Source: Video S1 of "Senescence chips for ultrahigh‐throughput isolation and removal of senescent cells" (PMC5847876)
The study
The authors build a PDMS microfluidic chip intended to sort particles and cells by size, because cells enlarge when they become senescent. Inside the channel is a slanted row of micropillars (the "3D filter array"), set at an angle to the flow. Sample and PBS buffer enter by two separate inlets; downstream the channel divides into a left and a right outlet.

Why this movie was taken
It is a test of the chip with polystyrene microbeads of two sizes, 10 µm and 18 µm. No cells appear to be used here, and there is no stain or fluorescent marker. It is a single greyscale transmitted-light view from above, showing the channel walls and the slanted pillar rows. The pillar spacing is probably 4 µm, but this is not stated for this movie. Flow rate and frame interval are not given. The printed scale bar reads 100 pixel; no micrometre value or clock is shown.

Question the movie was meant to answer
What path does each size of bead take along the channel and around the pillar array?

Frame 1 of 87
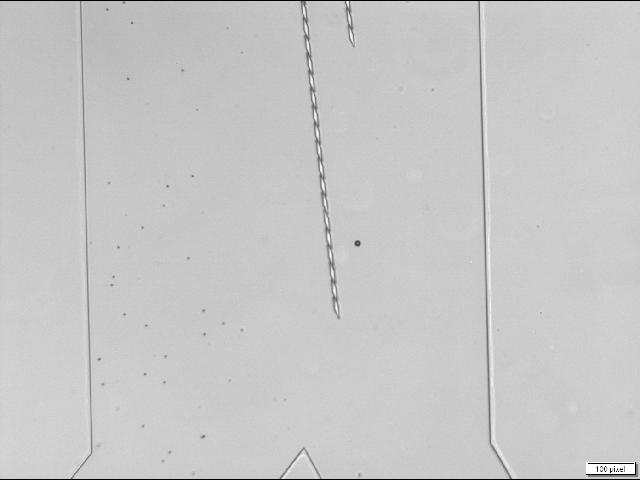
The chip is a physical size sorter, and polystyrene beads stand in here for cells: 10 µm beads for smaller ones and 18 µm beads for cells enlarged as in senescence. Because the beads are rigid and do not adhere or respond, the test isolates size from the deformability and stickiness that would also affect a real cell's path. Flow should run toward the fork, where a wedge divides the stream between two outlets. The pillar row slants rightward as it approaches the fork, so a particle too large to cross should be guided along its right face, while smaller ones cross to the left. If the gaps really are about 4 µm, even a rigid 10 µm bead could not pass between the pillars, so small beads may cross by another opening, such as above or below them; this view from above cannot tell.

The two populations already appear separated near the end of the array. Many small particles, probably the 10 µm beads, are scattered left of the row, while one clearly larger particle, probably an 18 µm bead, lies just to its right. The row ends right of the wedge's tip, which favours the right outlet for that bead. A single frame shows neither motion nor where the beads crossed.

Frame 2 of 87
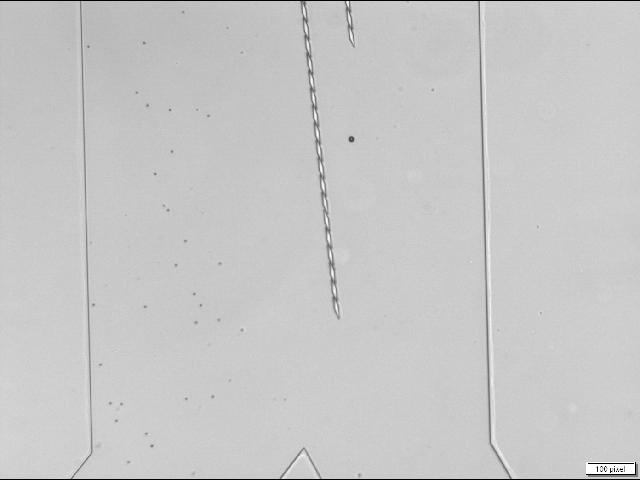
Flow probably carries both bead sizes past faster than the recording can follow. Nearly all the small beads occupy new positions and cannot be matched one to one, yet they still travel left of the row. The large bead is now farther upstream than the one seen before, so it is most likely a second 18 µm bead on a similar path; a reversal of flow cannot be excluded from two frames.

This bead lies several diameters from the long row, almost directly downstream of the tip of the shorter upstream row. It was therefore probably displaced by that row and released into a laminar streamline, rather than sliding along the long row here as I first suggested. No small bead is seen crossing, and the nearly empty fluid beside the row suggests their crossing occurred upstream. A few faint specks have not moved, so my count of small beads probably included adherent beads or debris.

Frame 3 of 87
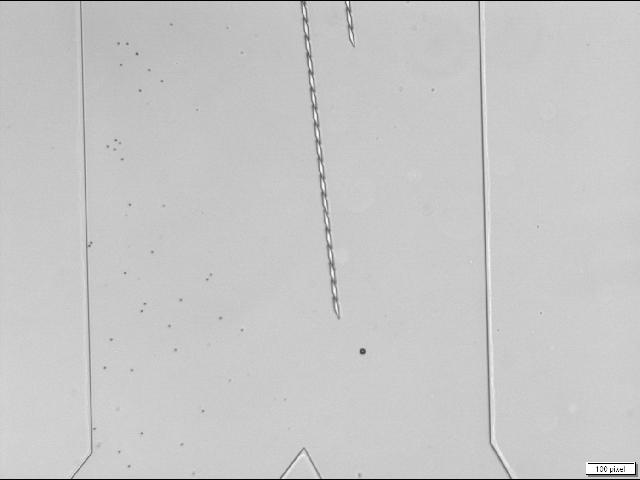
A large bead, probably 18 µm, is now on the right-outlet side of the channel, just beyond the long row's last pillar and well right of the wedge tip. It may be the bead seen before, carried nearly half the visible channel, but it may equally be another one. The small beads share no common displacement between the two views, as slow carriage would give, so the flow may replace most particles within one interval. I therefore take neither a speed nor a direction from this pair; flow toward the fork rests on the chip's layout.

Together the positions seen so far form a line that tilts rightward less than the row does, so path and row draw closer but a gap remains throughout. This supports carriage by laminar flow here, rather than sliding along the pillars; any deflection probably occurred upstream.

The small beads, probably 10 µm, again occupy mostly new positions, all left of the row, some loosely clustered near the left wall. At least one mid-channel bead has stayed put, so it is probably stuck to the chip and should not be counted as sorted. No crossing is visible.

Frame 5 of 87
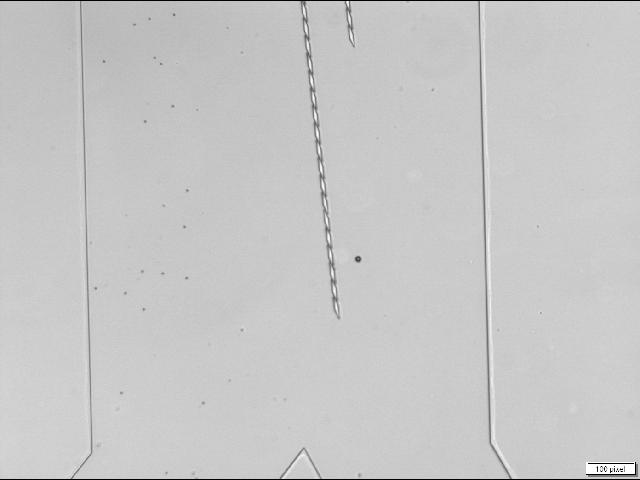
An 18 µm bead (identified by its size) now appears against the shorter upstream row itself. It touches that row's right face at the upstream edge of the view, about five bead diameters above the tip; in the next view a large bead lies beside the lower part of the long row, clear of it. The bead from the previous note has left the view, so the one at the pillars is another. Whether these two sightings are one bead is uncertain, because the small beads between them cannot be matched by any common shift.

The position at the pillars strengthens the earlier inference that deflection happens upstream. The slanted row probably blocks the bead while flow pushes it along the face; past the tip, laminar flow would carry it almost parallel to the channel walls. The bead beside the long row lies on nearly the same line as the earlier ones, as expected if the row's tip sets the exit streamline.

Small beads, probably 10 µm, remain left of the long row but are now fewer, a change no larger than random arrival would give. The stationary mid-channel bead persists. Where small beads cross is still unseen.

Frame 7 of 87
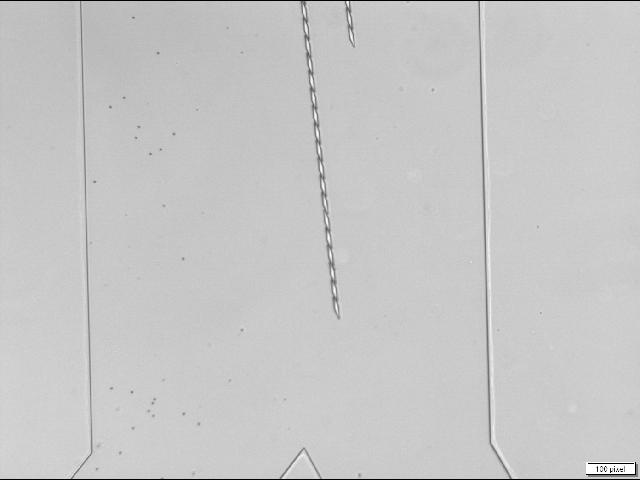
The chip shows another 18 µm bead, identified by its size, on the right-outlet side: it lies just beyond the long row's last pillar, well right of the wedge tip, and is gone by the current frame. It most likely entered the right outlet, though the exit itself fell between frames.

It could be the bead last seen beside the row, moved downstream with almost no sideways drift. That step would cover less than a quarter of the visible channel, whereas the bead in the very first view had to cover about half of it to leave in one interval. Two different beads on one streamline therefore fit at least as well; bead height in the parabolic flow or uneven frame timing could also explain the mismatch.

The small beads, probably 10 µm, become more numerous, then appear as two loose groups separated by a sparse stretch. Such clumps are no stronger than independently arriving beads would form by chance. All the moving ones stay left of the row, and several fixed specks persist, probably adherent beads or debris. No crossing is visible.

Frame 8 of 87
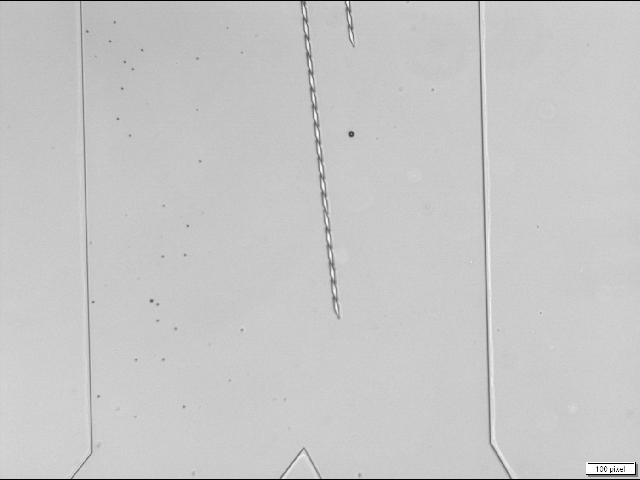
Another 18 µm bead, identified by its size, has entered on the right side of the long row, so the large-bead path is repeating. It was not in view one frame ago and now sits almost directly downstream of the shorter row's tip, with a clear gap to the long row. This strengthens the idea that the tip sets the release streamline, although this bead's contact with the shorter row was not seen.

The small beads, probably 10 µm, now fill the stretch that was nearly empty, in a loose stream left of the long row. Their number has hardly changed, so the empty stretch was probably a chance gap between independently arriving beads. One particle among them looks darker and somewhat larger, but still clearly smaller than the 18 µm bead. It may be an unusually large bead, an unresolved pair or a bead at another focal height, so it is not clear evidence of a sorting error. The stationary mid-channel beads persist, and no crossing is visible.

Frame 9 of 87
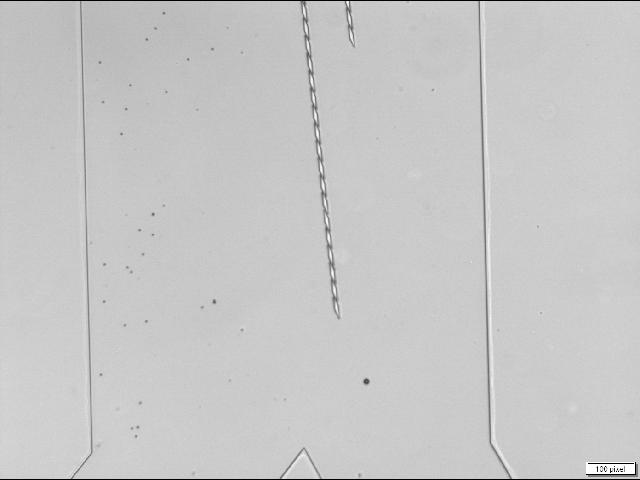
The chip again shows an 18 µm bead, identified by its size, just beyond the end of the long row on the right-outlet side. It may be the bead last seen downstream of the shorter row's tip, which would have covered about half the visible channel; a new bead on the same line would look the same. The small beads still share no common shift between views, so I take no speed from it. Either way, this position lies only slightly right of the previous one, a smaller sideways change than the row's slant, and is clear of the pillars, so fluid rather than contact probably sets the path here.

The small beads, probably 10 µm, are mostly replaced or displaced, yet all the moving ones remain left of the long row. A dark, slightly elongated particle now lies nearer mid-channel; it resembles two beads stuck together. It is probably not the dark one seen before, because that would require sideways travel with no downstream progress. It still sits on the left-outlet side of the wedge. No crossing is visible.

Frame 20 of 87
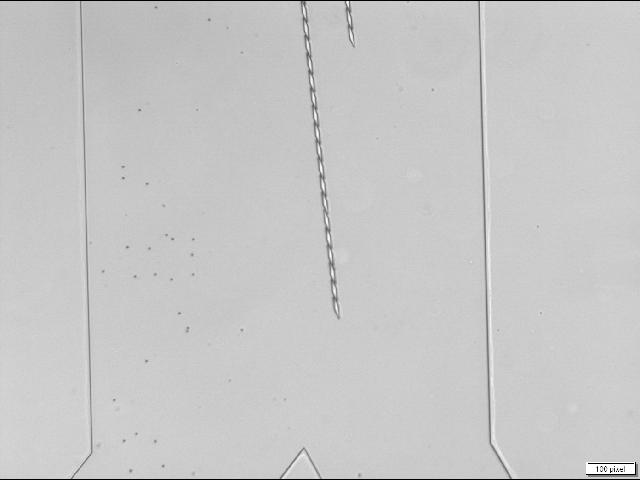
The flow clears 18 µm beads (identified by size) from the visible channel within single intervals, and then their supply lapses. Early on, one large bead lies just downstream of the shorter row's tip, clear of the long row. In the next view it is gone, having to cover about four-fifths of the visible channel, and another touches the right face of the shorter row at the upstream edge of the view. That one is gone too by the following view, which required nearly the whole visible length in one interval. Steps of half a channel are therefore too short, and many sightings in neighbouring views are probably different beads. No other large bead follows, so the later views do not test large-bead sorting.

The small beads, probably 10 µm, keep arriving in loose, chance-like groups with a few close pairs. They stay left even past the end of the long row, where no barrier separates them from the right side. Laminar flow with little sideways mixing probably holds them there. No crossing is visible, though one could fall between frames.

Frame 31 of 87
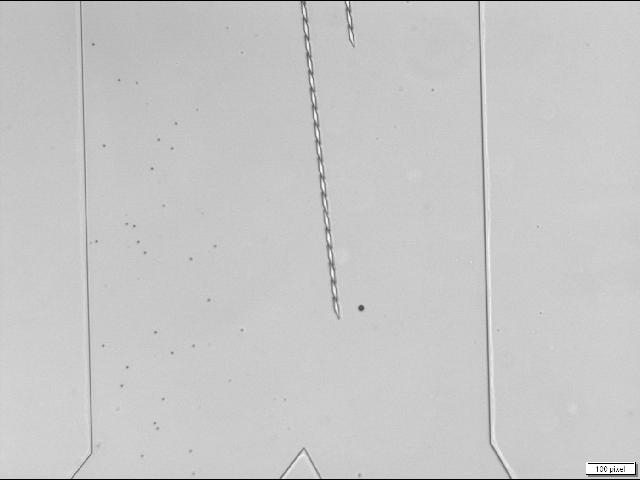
The chip is again delivering an 18 µm bead (identified by its size) along the right-hand path, after a long stretch in which none was seen. The bead now lies beside the last pillars of the long row, a few diameters to their right, nearly in line with the shorter row's tip and well right of the wedge. This fits the release streamline inferred earlier, and suggests the gap reflected sparse supply rather than a changed route. Its arrival and contact with either row were not seen.

The small beads, probably 10 µm, keep arriving in uneven groups, but their band also shifts sideways: they run mostly near the left wall, then nearer the middle of the left side, and are now broadly spread. Where they crossed upstream, or small fluctuations in the balance between sample and buffer flow, could explain this. The separation tolerates it, since all moving small beads remain left of the row. One dark, elongated particle, probably a bead pair, also stays left. No crossing is visible.

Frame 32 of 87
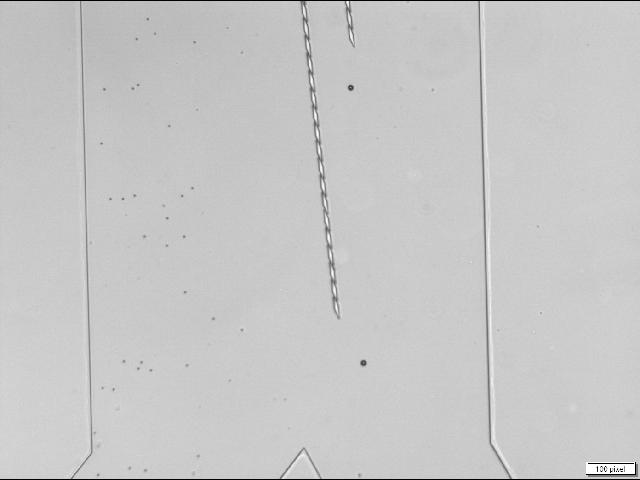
The chip now carries two 18 µm beads (identified by size) at once, both on the right-hand path, so large-bead supply has picked up again after the sparse stretch. One bead is newly arrived just downstream of the shorter row's tip; the other lies beyond the long row's last pillar, well right of the wedge. A line joining them runs almost parallel to the channel walls and slants less than the row, which fits a shared laminar streamline set at that tip.

The downstream bead could be the previous one after an unusually short step. However, the new arrival must have moved farther in the same interval, so the beads would be travelling at unequal speeds, possibly at different heights in the flow. Alternatively, one fast bead replaced another, so I cannot derive a speed here.

The small beads, probably 10 µm, mostly rearrange into new loose groups, and the moving ones remain left of the row, with some nearing the left outlet. No crossing is visible.

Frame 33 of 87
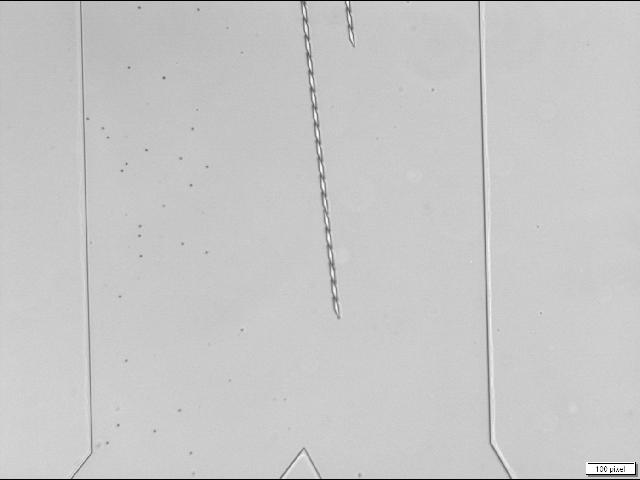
The flow has cleared both 18 µm beads (identified by size) from view in one interval, and no new one has arrived. Neither reappears left of the row, so they most likely continued into the right outlet, though neither exit was seen. The bead just below the shorter row's tip had to cover about four-fifths of the visible channel, as did the earlier bead that vanished from near this tip. Repeated one-interval clearances make the short steps suggested by neighbouring sightings doubtful; they more likely join different beads, unless bead height or uneven frame timing changes the speed.

The small beads, probably 10 µm, are again replaced or rearranged. Those moving stay well left of the long row, with several approaching the left outlet, so their route holds whether or not large beads are present. The mid-channel bead level with the row's end has not moved, which fits adhesion. No crossing is visible.

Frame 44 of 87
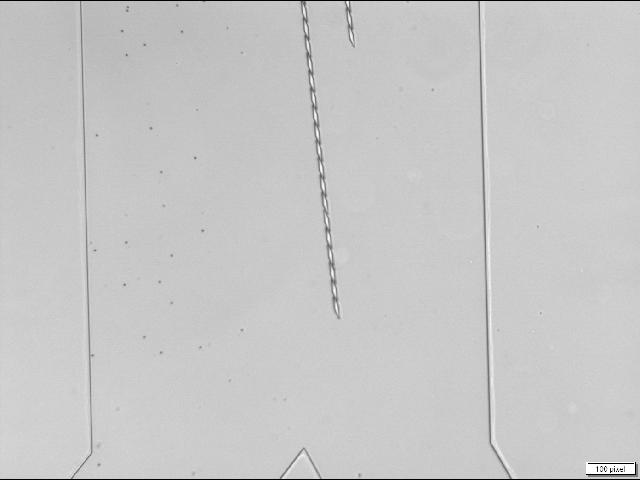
The chip shows both ends of the 18 µm route in one view (beads identified by size). At the start of the interval one large bead touches the right face of the shorter row, while another lies in the mouth of the right outlet, past the wedge tip and on its right side. This is direct evidence for the destination that earlier notes could only infer. In the next two views a single bead lies beside the lower half of the long row, then one lies beyond its last pillar; they could be one bead or successive ones on the same streamline. No other follows, and the remaining views test only small beads.

The small beads, probably 10 µm, pass in denser and sparser views, no more variable than random arrival would give. The moving ones still leave a wide empty strip beside the long row, well short of the wedge tip. Small beads may need no sideways push: they may simply follow streamlines through or around the slanted rows upstream, while large beads are displaced rightward. That crossing remains out of view. The adherent mid-channel bead has not moved.

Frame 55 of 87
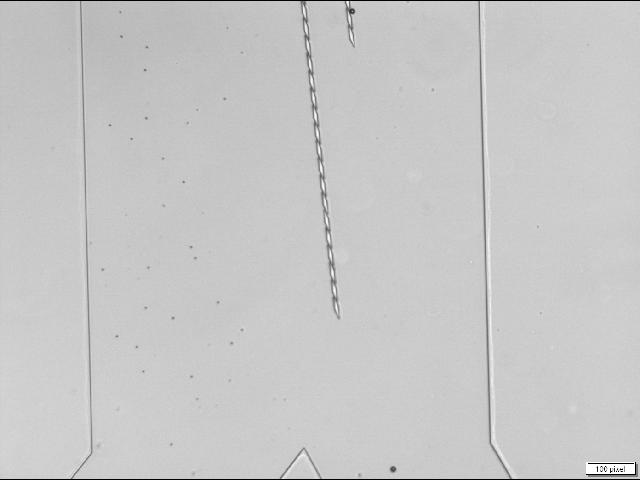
The chip delivers 18 µm beads (identified by size) again, and the pillars pass them on without holding them. Large beads touch the right face of the shorter row three times in the later part of the interval, which strongly supports guidance by the pillars. The last two contacts nearly coincide in position, but the view between them shows no large bead, so they are different beads; each of the first two had left both row and channel by the next view. As the last touches the row, another lies in the mouth of the right outlet, repeating the pair of positions seen before.

Earlier, large beads beside and then beyond the long row follow the usual line, almost parallel to the walls. The outlet bead lies farther right, probably because the streamlines spread as the flow divides around the wedge.

The small beads, probably 10 µm, keep coming, including a loose cluster nearing the left outlet. All the moving ones stay left of the long row, so sorting holds as large-bead supply recovers. No crossing is visible.

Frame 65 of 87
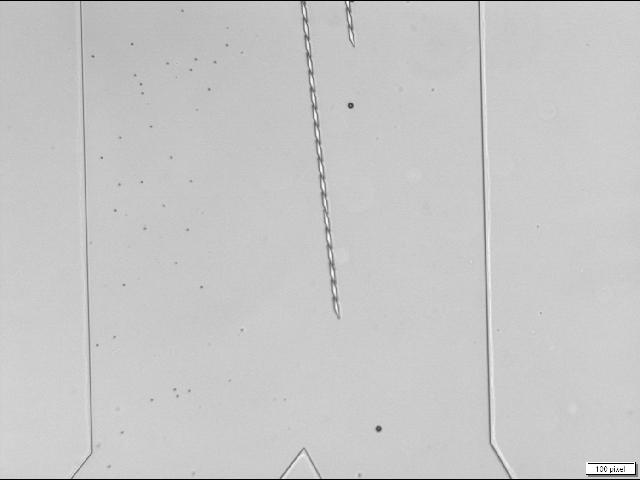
The chip keeps its size sorting as 18 µm beads (identified by size) arrive intermittently. The large bead at the shorter row's face is gone by the next view, which shows no large bead at all, so it did not clog there. The bead then seen beyond the long row's last pillar is therefore a new arrival. After a gap, another touches that face near the tip, again consistent with guidance and release. Now one large bead lies downstream of the tip, another is just short of the wedge's tip on its right, and a third is just entering along the shorter row.

Taken together, large-bead positions at successive distances trace a path that is nearly straight beside the long row, then bends increasingly rightward near the fork. This supports streamlines spreading around the wedge, although separate beads, not one tracked bead, provide the path.

The small beads, probably 10 µm, vary between sparser and denser views, as random arrival would give. Even when dense the moving ones stay left, as do two darker particles, one elongated and probably a pair. No crossing is visible.

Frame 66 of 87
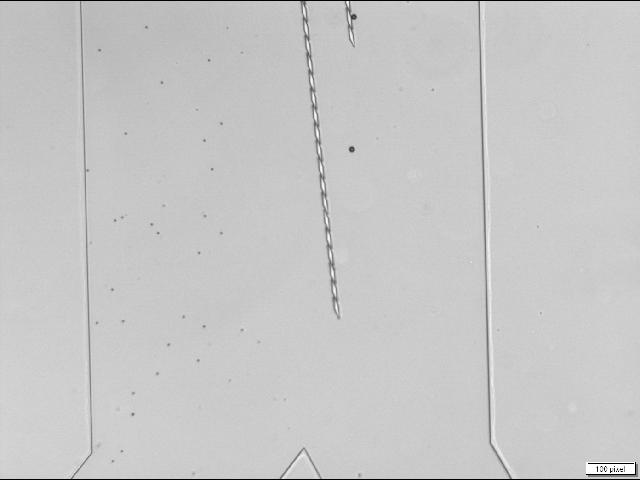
The chip is now receiving 18 µm beads (identified by size) in closer succession: one touches the right face of the shorter row above its tip, while another lies downstream beside the long row, clear of its pillars. This pair shows guidance and release in a single view, and the released bead lies almost straight downstream of the tip. The bead level with the wedge has left, most likely through the right outlet, but its exit was not seen.

The bead beside the long row could be the earlier one after a very short step. However, the small-bead groups cannot be matched after a similar shift, so fast replacement by a new bead seems more likely, and I take no speed from it.

The small beads, probably 10 µm, have rearranged, with those moving still left of the long row. A tiny speck in the mouth of the right outlet is unmoved, so it is not evidence of a small bead being missorted. No crossing is visible.

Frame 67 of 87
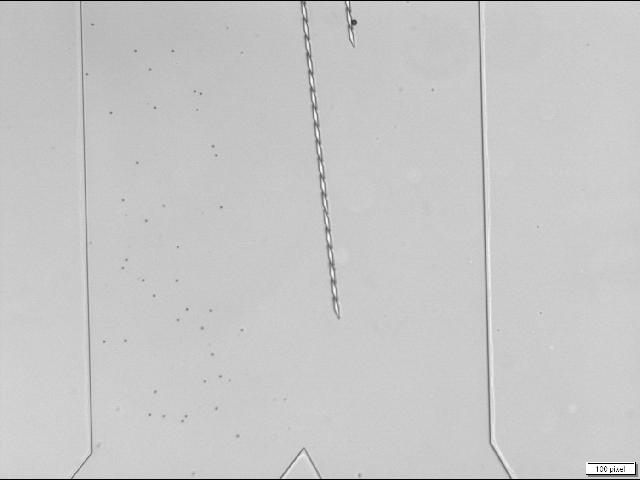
The pillars may be slowing an 18 µm bead (identified by size) while the open stream clears another. A large bead again touches the right face of the shorter row, less than one bead diameter nearer the tip than before. If it is the same bead, contact with the pillars and the slower fluid beside them probably retard it. A new bead arriving at nearly the same place would look the same, so a brief hold-up is not proven. Slower travel there would help explain why large beads are caught so often against this short visible stretch.

The free bead beside the long row has gone, having to cover roughly two-thirds of the visible channel to leave. It most likely took the right outlet, though its exit was not seen.

The small beads, probably 10 µm, are replaced by a slightly denser, loose group approaching the left outlet. All the moving ones stay left of the long row, and no crossing is visible.

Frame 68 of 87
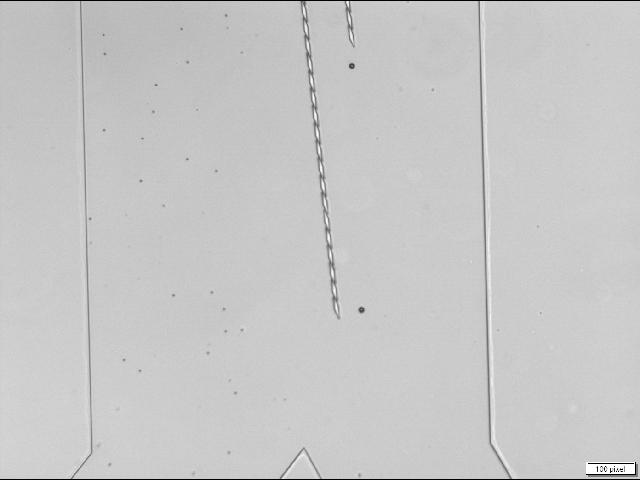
The chip now carries two 18 µm beads (identified by size) in file on the right-hand path: one has just cleared the shorter row's tip, and the other lies beside the long row's last pillars, a few diameters to their right. The line joining them runs nearly parallel to the walls, again fitting a shared laminar streamline set at that tip.

If beads keep their order, the one previously against the shorter row moved to the end of the long row, and a new one replaced it upstream. The alternative, a slow bead just slipping off the tip, would require another to enter and overtake it, perhaps at a different height. The first reading is simpler and gives no sign of retention at the pillars in this interval, so it weakens the case for a hold-up without excluding an earlier one.

The small beads, probably 10 µm, are replaced by a sparser group. All the moving ones stay left of the long row, and no crossing is visible.

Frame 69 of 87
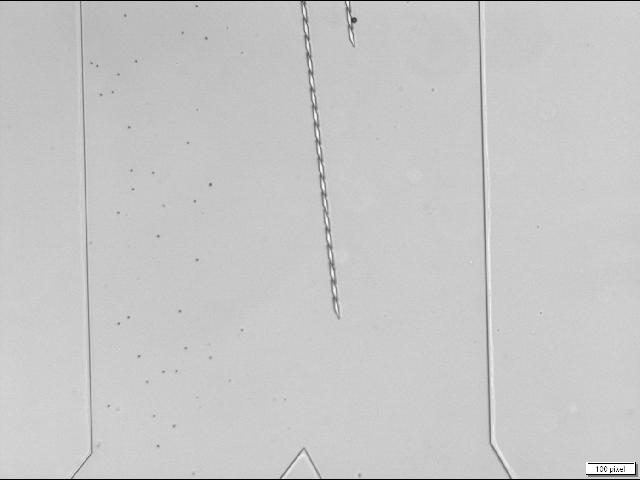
The flow has cleared both 18 µm beads (identified by size) from view, and another now touches the right face of the shorter row above its tip. Large beads are therefore still arriving in close succession and being guided along the pillars. The bead just below that tip had to cover more than four-fifths of the visible channel to leave; it most likely took the right outlet, although its exit was not seen.

If beads kept their order, this step is longer than the one inferred previously for a bead starting against the pillars. A slow start beside the row would explain the difference, but so would uneven frame timing, so retention remains unproven.

The small beads, probably 10 µm, are replaced by a denser group, with many nearer the left wall. A darker, slightly larger particle travels with them, perhaps a pair or a bead at another height. All the moving ones stay well left of the long row, while the mid-channel bead remains fixed. No crossing is visible.

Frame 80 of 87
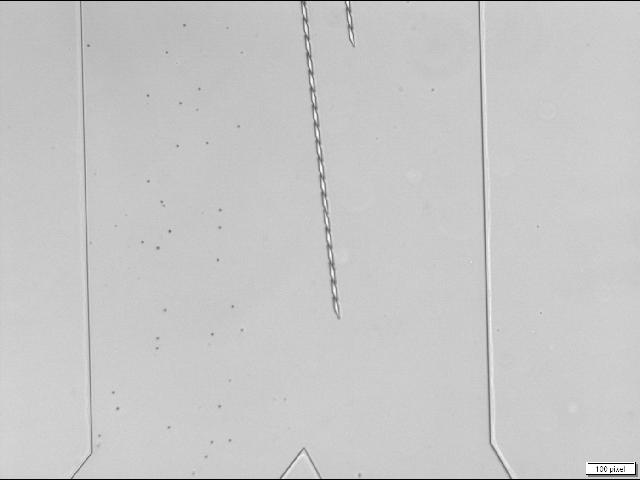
The chip passes a few more 18 µm beads (identified by size), then its large-bead supply lapses again. The bead last seen against the shorter row is gone by the next view, which shows no large bead, so the pillars did not hold it. A new one then lies just below that row's tip, clear of it and almost straight downstream. In the following view one large bead touches the shorter row near its tip while another lies beyond the end of the long row, well right of the wedge, showing guidance and release together. Both are gone one view later, and the remaining views test only small beads.

The visible pillar faces are left bare, so the array deflects large beads here without accumulating them, as a tangential filter should. Stickier, deformable cells might not clear so cleanly.

The small beads, probably 10 µm, keep coming, including a dense group nearing the left outlet and later loose files. Their band edges slightly toward mid-channel by the end, possibly through a change in inlet flow balance. All the moving ones, including several darker particles, stay left of the long row and wedge tip. No crossing is visible.

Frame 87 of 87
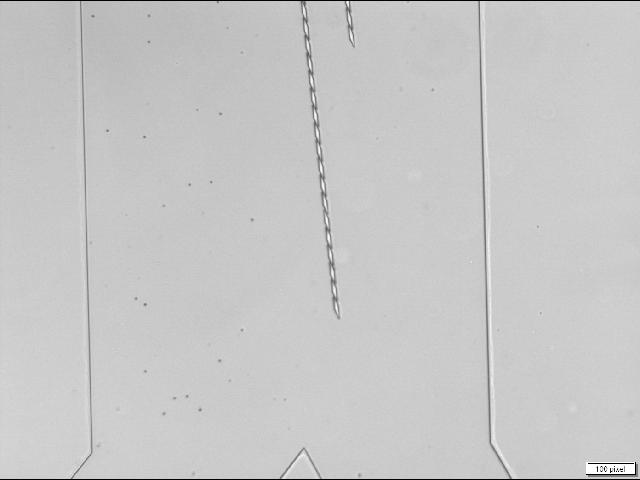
The chip carries only small beads, probably 10 µm, to the end of the movie. No 18 µm bead appears in these views, so they do not test large-bead guidance further. The small beads become denser, with one loose cluster nearing the fork, and then thin to a scattered few, a range that random arrival can produce. Laminar flow probably keeps even the moving bead nearest mid-channel left of the wedge tip. The mid-channel bead has not moved, so it remains best read as adherent.

Across the movie, the two sizes keep separate routes: small beads stay left, while large beads are probably guided by the shorter row, released at its tip and carried to the right outlet, where two were caught in the mouth. The band of small beads has crept toward the array by roughly 5% of the channel width since the start, without reaching it. The crossing remains unseen, so small beads might pass through or around the rows upstream, or might never have met them. Without outlet counts, purity is unknown, and rigid beads cannot show how deformable, sticky senescent cells would behave.

